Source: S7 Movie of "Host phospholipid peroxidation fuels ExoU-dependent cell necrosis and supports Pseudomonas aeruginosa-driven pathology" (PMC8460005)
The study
The authors ask how ExoU, a phospholipase toxin that the bacterium Pseudomonas aeruginosa injects into host cells, affects those cells, and test whether host lipid peroxidation plays a part, using cultured cells, mice and human bronchial organoids. The organoids were grown from normal lung tissue next to tumours removed from patients, and are embedded in a gel matrix.

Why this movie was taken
It is the uninfected, no-drug condition in a set of six organoid movies (uninfected, or microinjected with ExoU-expressing or ExoU-deficient bacteria, each with or without the lipid peroxidation inhibitor ferrostatin-1). A single panel shows one organoid in transmitted light with an orange-red overlay, taken to be propidium iodide, a dye that enters cells whose plasma membrane is permeabilised and so marks damaged or dying cells. Images were taken every 15 min with a 10x objective at 37°C; the number at top left (0 to 690) fits minutes. Scale bar 275 µm.

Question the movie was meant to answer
Without bacteria or drug, what happens over about 11.5 h to the organoid's shape and size and to the amount and location of the propidium iodide signal?

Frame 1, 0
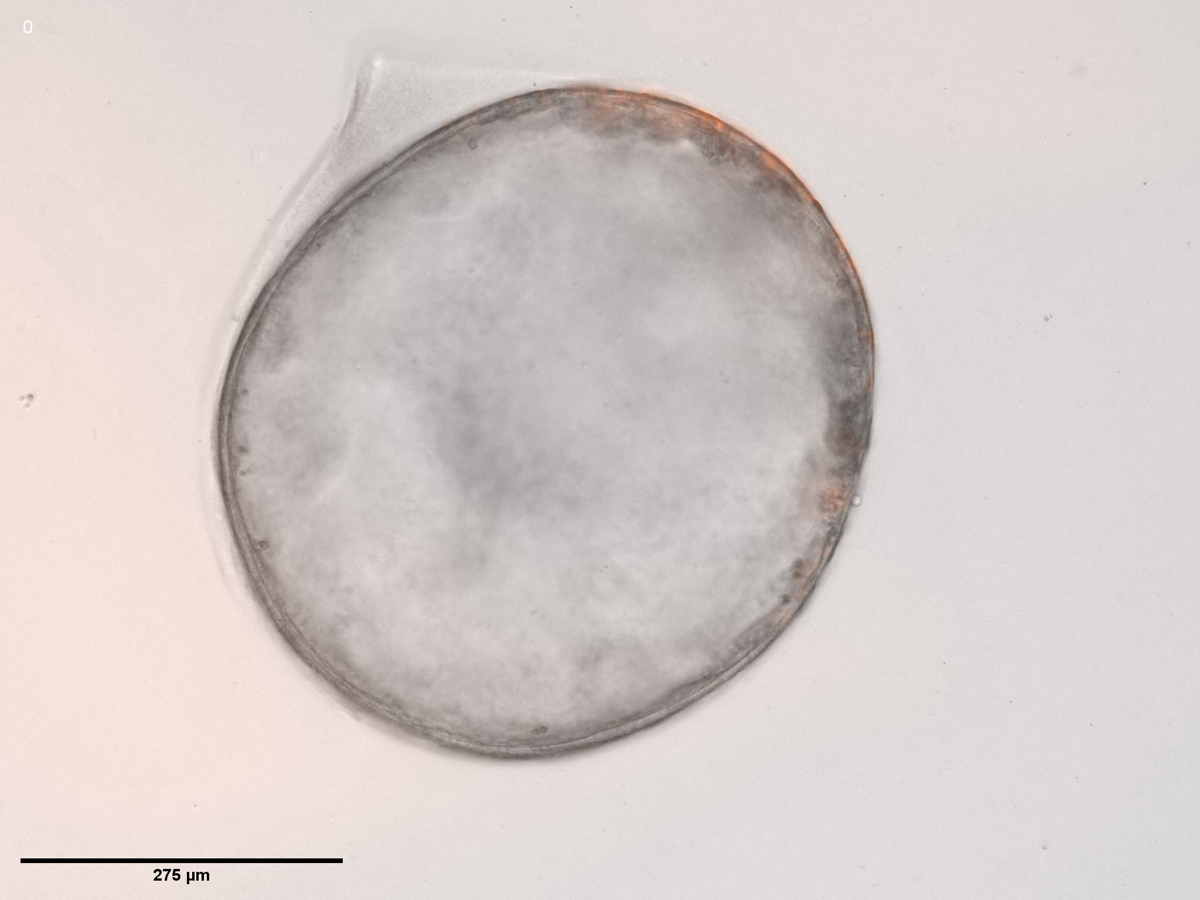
A human bronchial organoid is a closed epithelial shell around a fluid-filled lumen. In airway organoids of this type, basal progenitors sit against the matrix, and secretory and ciliated cells face inward. Tight junctions seal the sheet, and ion transport with water following by osmosis keeps the lumen inflated, so a round outline depends on an intact, living epithelium. This movie asks how well that holds for 11.5 h with neither bacteria nor ferrostatin-1, setting the baseline of shape and cell death against which ExoU injury can be judged.

At the start the organoid is distended and nearly spherical, about 560–575 µm across. Its thin, smooth, continuous wall suggests that the barrier is holding luminal pressure. The mottled grey interior is probably out-of-focus epithelium above and below the focal plane, perhaps with mucus or shed cells, and a few small dark bodies along the inner face may be cells being extruded. A transparent tented sheet against one flank is probably gel matrix.

Propidium iodide already marks some cells, confined to one arc where the wall looks thicker and darker, with a few patches further along. These cells lost membrane integrity before filming, probably through normal turnover or handling, while most of the wall excludes the dye.

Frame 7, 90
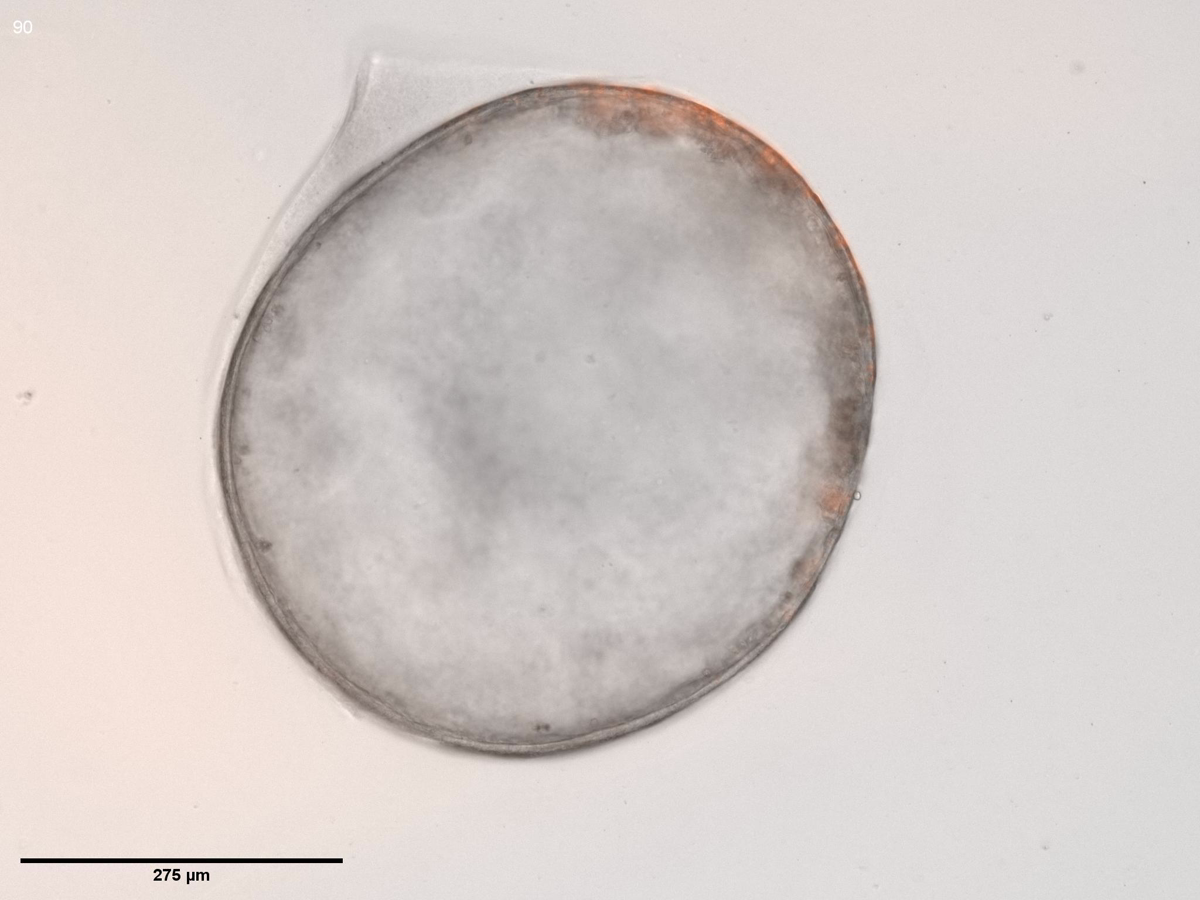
The epithelium holds its seal and its luminal pressure through the first hour and a half. The organoid keeps the same rounded outline and, within about 0.5%, the same diameter, so ion and water transport into the lumen probably still balances any leak. A leaking shell would be expected to sag or shrink, and this one does neither.

Propidium iodide rises fastest in the first 45 min and then slows to about a third of that rate. The gain comes in the arc that was already marked and also, more diffusely, in the thicker, darker stretch further along the wall, which was nearly unstained at the start; its small patch also strengthens. A quick rise that soon slows, in several places at once, is what dye diffusing through the gel and filling cells permeabilised before filming would give, so I favour that over a burst of new death, though a few neighbouring cells may be newly losing membrane integrity and single cells are not resolved well enough to decide. No discrete labelled site appears elsewhere, so damage remains local. Several small dark bodies stay at the inner face, and I see no clear wave of shedding.

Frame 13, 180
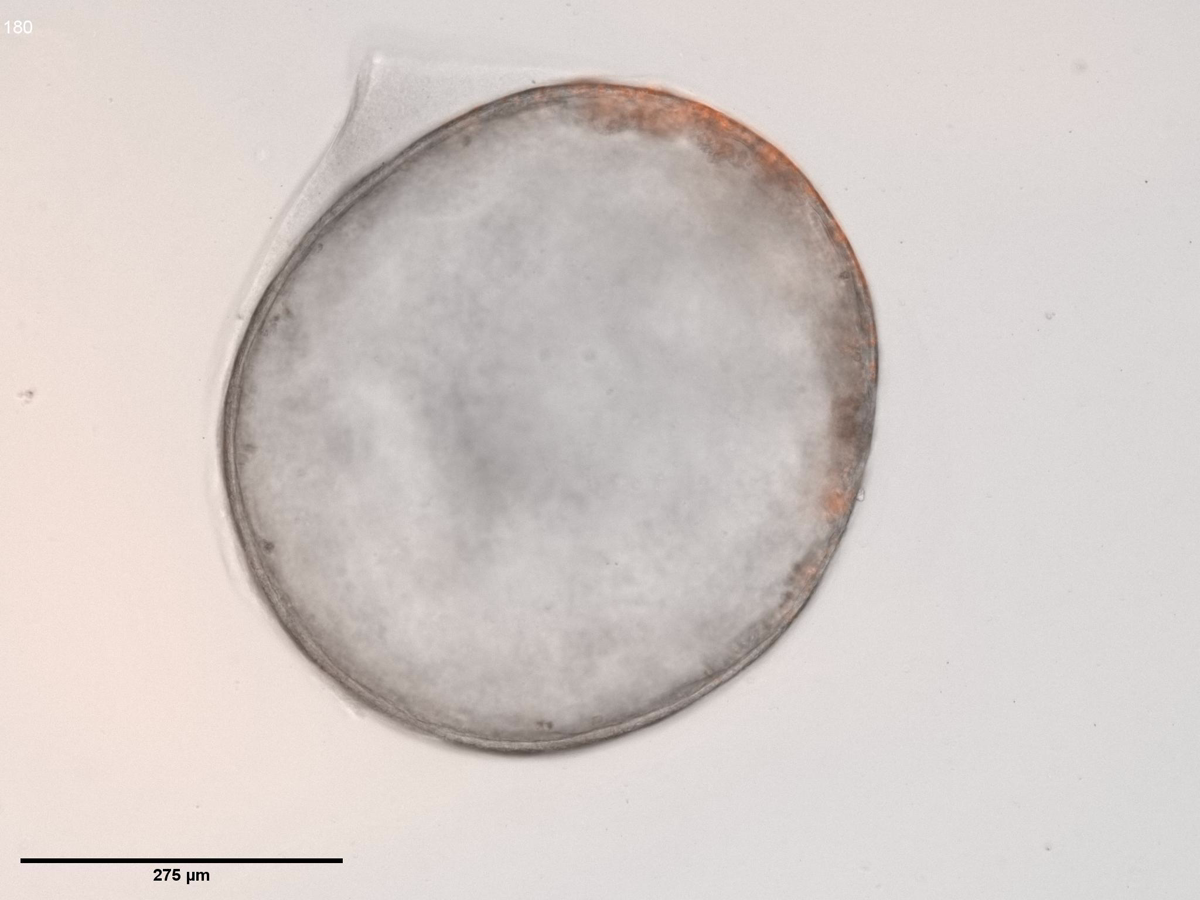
The epithelium stays sealed and inflated through three hours, its outline and diameter unchanged within about 1%, so lumen filling and leak probably still balance.

Membrane damage increases slowly in the same region. Propidium iodide grows slightly stronger in the original arc, and small points of signal now show more clearly along the thicker wall leading to the separate patch. Their point-like look fits individual nuclei, which slightly favours a few more cells becoming permeable over dye simply accumulating in cells already dead, though cells are still not resolved. The rise is gradual, with no sudden burst, and the opposite wall remains unlabelled.

The dark bodies on that opposite inner face hold their places and take up no visible dye. They may be intact shed cells, debris without nucleic acid, or dead cells that the sealed epithelium shields from dye in the medium. Their fixed positions suggest attachment to the wall or mucus, and weaken my earlier idea of ongoing extrusion there.

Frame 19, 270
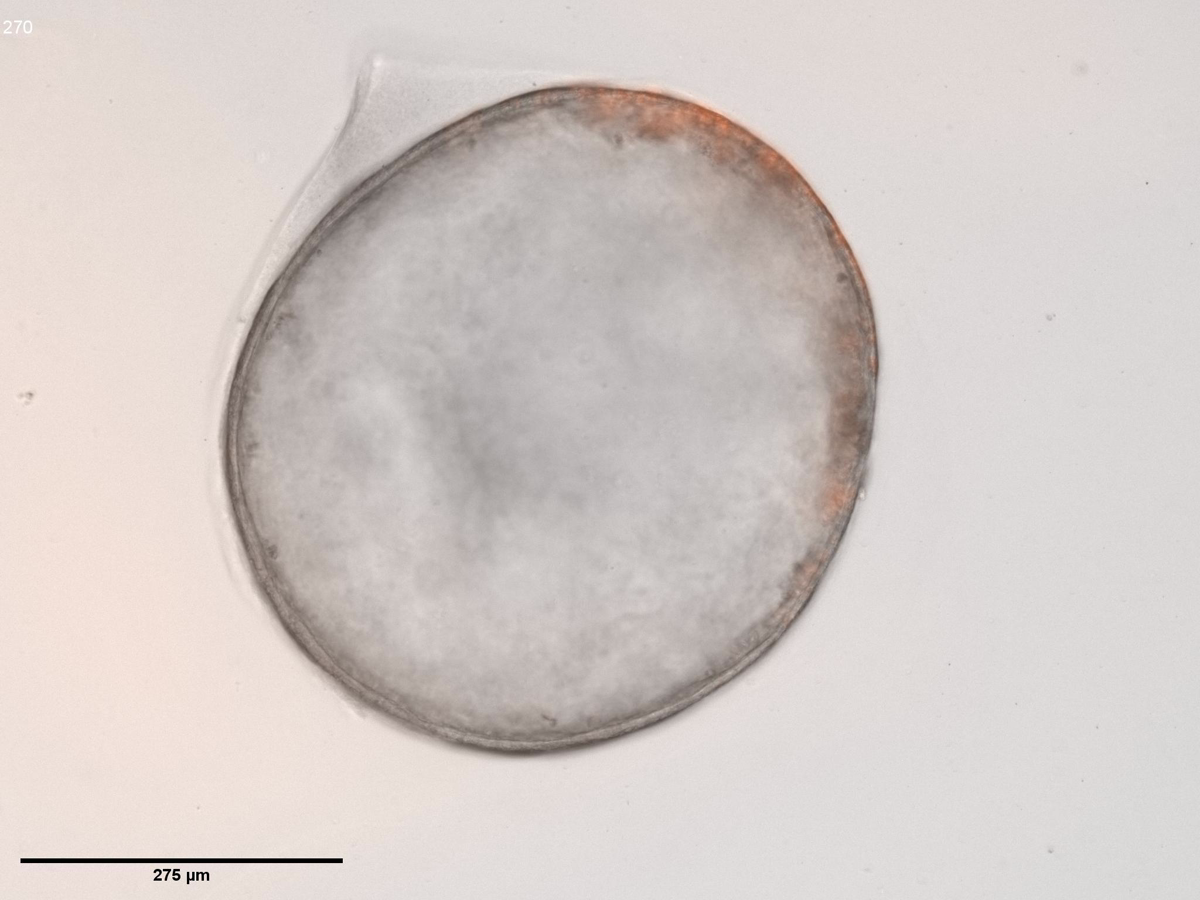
The epithelium remains sealed and inflated at four and a half hours, but it has begun to draw in very slowly. Since about three hours its mean diameter has fallen by about 2 µm, steadily from frame to frame, while the gel sheet beside it stays put. This probably means that leak or absorption now slightly exceeds fluid secretion, or that the shell is being reshaped in its gel; a slow change of focus could contribute. The smooth, rounded outline argues against any substantial leak.

Membrane damage stays confined to the same side. Propidium iodide remains strongest in the original arc and becomes more evident along the thicker wall below it, in a diffuse haze with small points. The gradual change fits either slow staining of cells already dead or occasional new permeabilisation. It shows no advancing front of death, and the opposite wall gains no discrete labelled cells.

In the last half hour a small dark body appears at the luminal edge of the stained arc, where the edge had been smooth. It may be one cell starting to round up or loosen. The older dark bodies on the opposite wall remain unlabelled and shift with the wall, which supports attachment to the epithelium or its mucus rather than free floating in the lumen.

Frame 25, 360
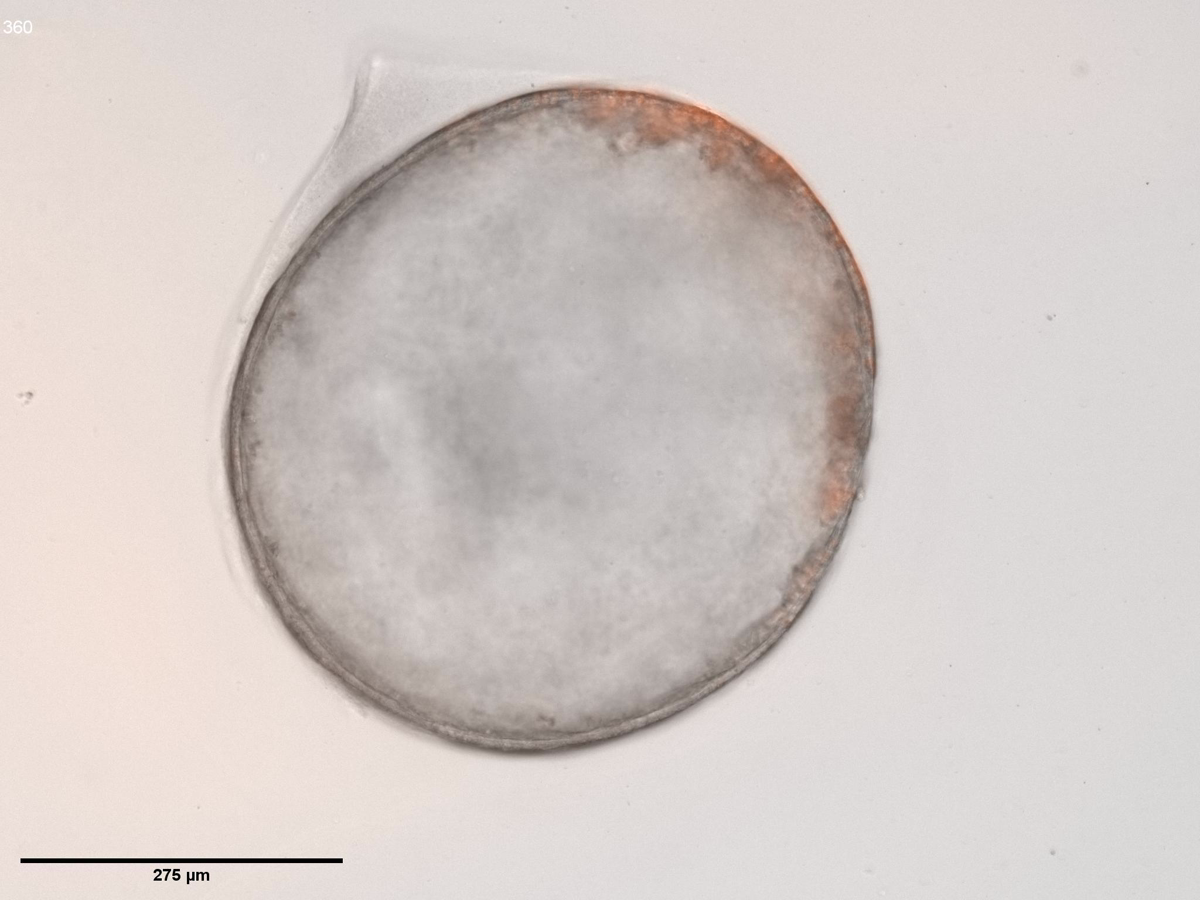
A single cell in the damaged arc probably starts to swell. The small dark body at the luminal edge of the arc gains a pale, rounded part from about 300 min, and by 360 min this bulges into the lumen, roughly 15–20 µm across and less stained than the tissue around it. The growth takes about an hour and is local, while detail in the rest of the wall changes only gradually, so a focus shift alone does not explain it well. In other cells, necrotic swelling comes before the membrane rupture that lets propidium iodide in (PMC3720895); whether this cell is dying that way is a guess.

The epithelium still holds its seal. Its slow drawing-in continues, so that width and height are now about 1% below the start, with fluid secretion probably almost offsetting leak. Along the damaged flank, a shallow flattening between the thicker stretch and the patch below it, faintly there from the beginning, has become a few micrometres deeper. This may be local slackening where cells have died, but it is too small to call a collapse.

Propidium iodide strengthens along this flank, in the original arc, the thicker wall and the lower patch, while the opposite wall gains no discrete site. The permeabilised zone is filling in rather than spreading around the shell, which fits slow staining plus occasional new cell death within already compromised epithelium.

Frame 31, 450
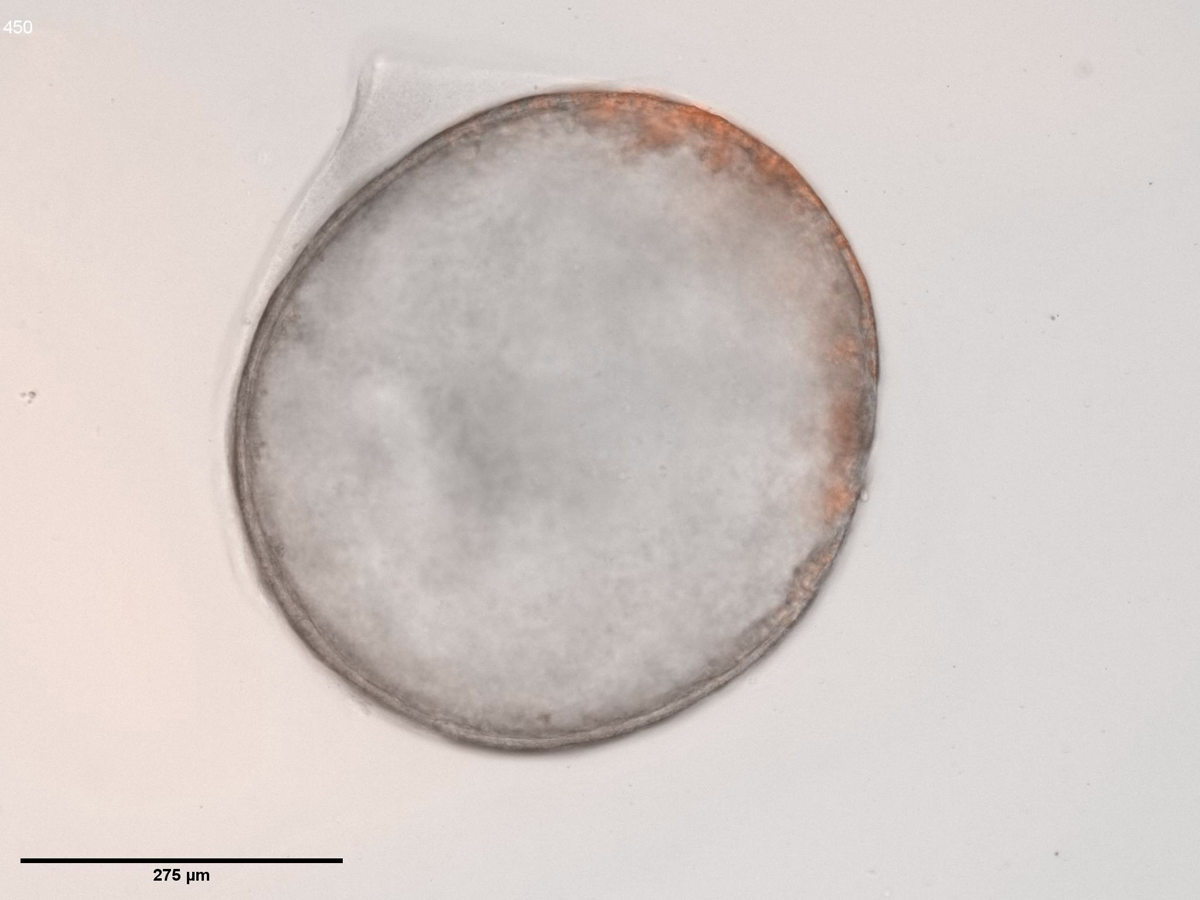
The swollen cell in the marked arc reaches its clearest form early in this interval and then breaks down. At about 375 min it is a rounded body about 20 µm across with a pale interior and a darker rim. By 405–420 min the pale interior has gone, and by 450 min a dull, weakly stained lump remains in the same place. Swelling, loss of the refractile interior and gain of propidium iodide, in that order, fit one cell rupturing and staying attached to the wall. I see no sign that it was shed into the lumen, and a cell moving through the focal plane remains possible.

Propidium iodide continues to rise along the flank about as fast as in the previous interval, in the same arc, thicker wall and lower patch. No discrete labelled site appears on the opposite wall. Damage is still filling in within one region, by continued staining, a trickle of new deaths like this one, or both.

The epithelium stays sealed and inflated but goes on drawing in, with width now about 1% and height about 1.5% below the start. A small sideways jump near the end is shared by the gel sheet and debris, so that part is sample movement. The shallow dent on the damaged flank is at most a micrometre deeper, and the neighbouring wall still bears the luminal pressure.

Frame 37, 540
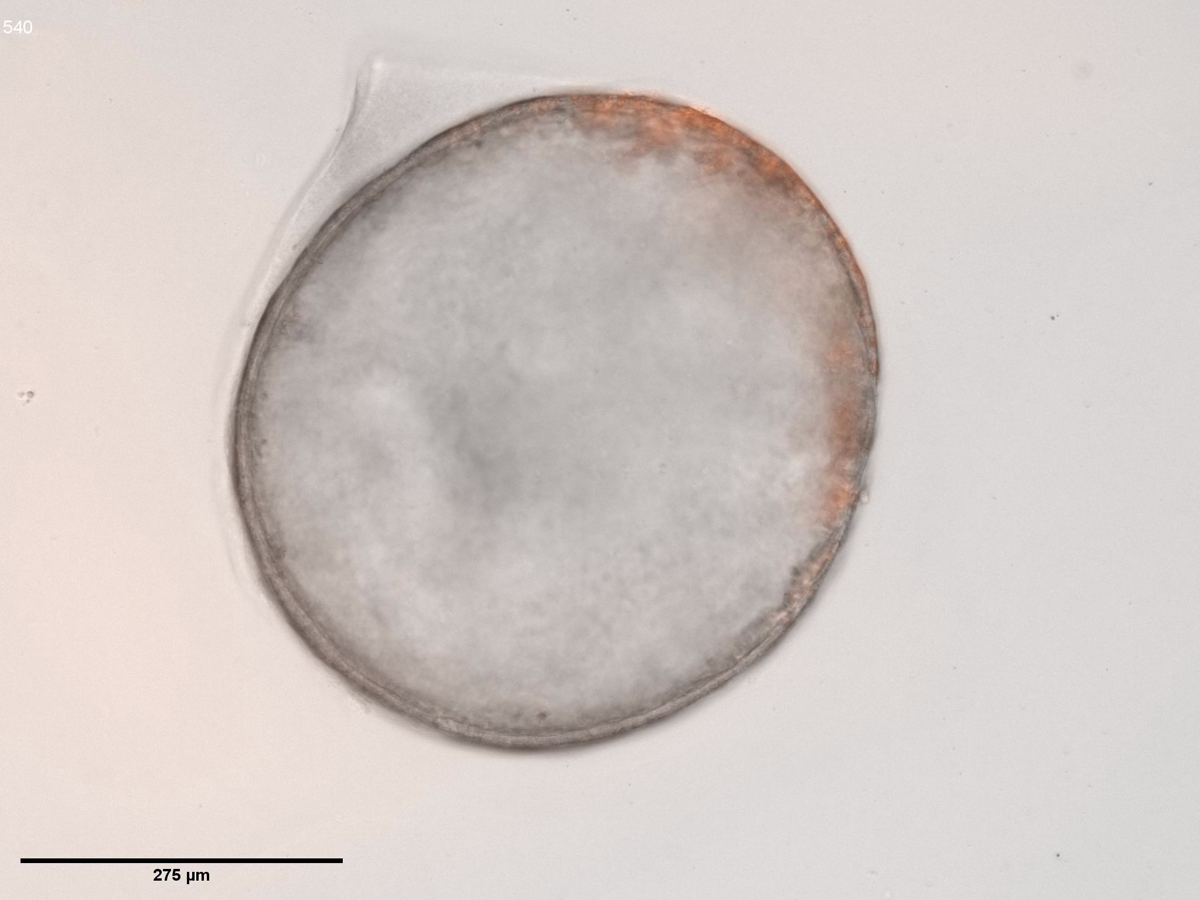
Membrane damage goes on building up slowly, at about half the earlier rate. Propidium iodide has levelled off in the brightest part of the original arc, where the permeable cells are probably fully stained, but it still creeps up in the thicker wall and lower patch. Those deeper or later-damaged cells are either still taking up dye or still failing one by one. No discrete site appears on the opposite wall, so this is a limited region filling in and not a spreading front.

The outer face of the arc, a smooth line earlier, becomes ragged in two places, where small stained tufts stick out toward the gel. Dead cells or their fragments may be loosening on the matrix side; a slow change of focus could also bring such material into view.

The epithelium stays sealed and inflated at nine hours while its slow shrinkage continues, with width now about 1.3% and height about 2.3% below the start. The shell has lost only this little through hours in which one flank carried permeable cells. Living neighbours therefore probably keep the sheet closed, or the dead cells stay wedged in place without opening a large leak. The frames cannot tell these apart. The shallow dent on that flank does not deepen further, so I see no collapse.

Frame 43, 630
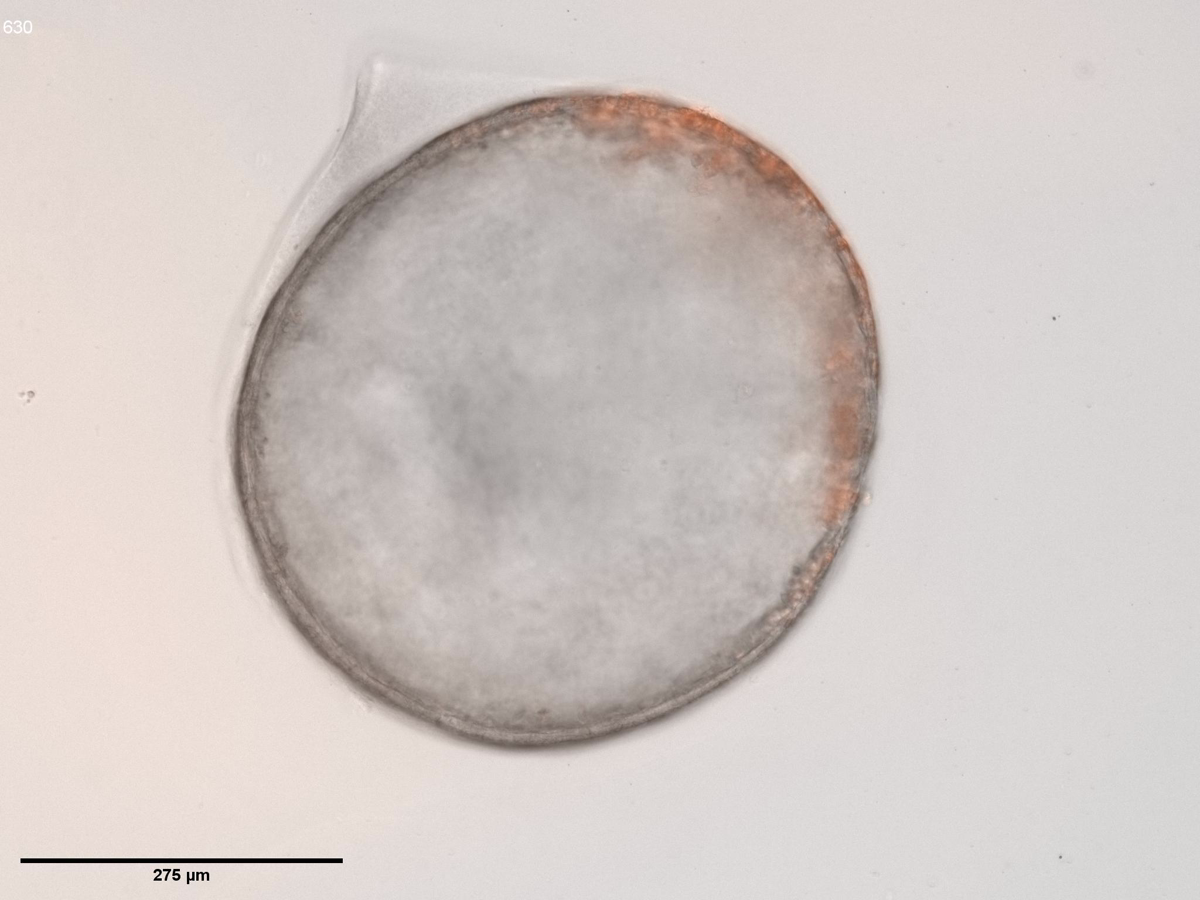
The epithelium stays sealed at ten and a half hours, and its slow drawing-in goes on: mean diameter falls by about another 2 µm. Without bacteria or drug, the shell loses fluid or rearranges very gradually but keeps its form. The dent on the damaged flank looks slightly shallower, so the permeable cells there have not started a wider failure, although softening of the edge as focus drifts could smooth it.

Propidium iodide still creeps up in the thicker wall and lower patch, at the same slow rate as in the previous interval, while the brightest part of the arc stays level. Faint stained points also become easier to see along the wall just beyond the patch, so the labelled flank may be lengthening slightly, but no site appears on the opposite wall. This favours a limited region of damaged cells over spreading death. The stained tufts on the outer face of the arc become more prominent.

The dark bodies on the opposite inner face stay in place throughout, moving only with the wall, and I see no evidence of shedding there. The wall around them softens gradually, consistent with slow focus drift.

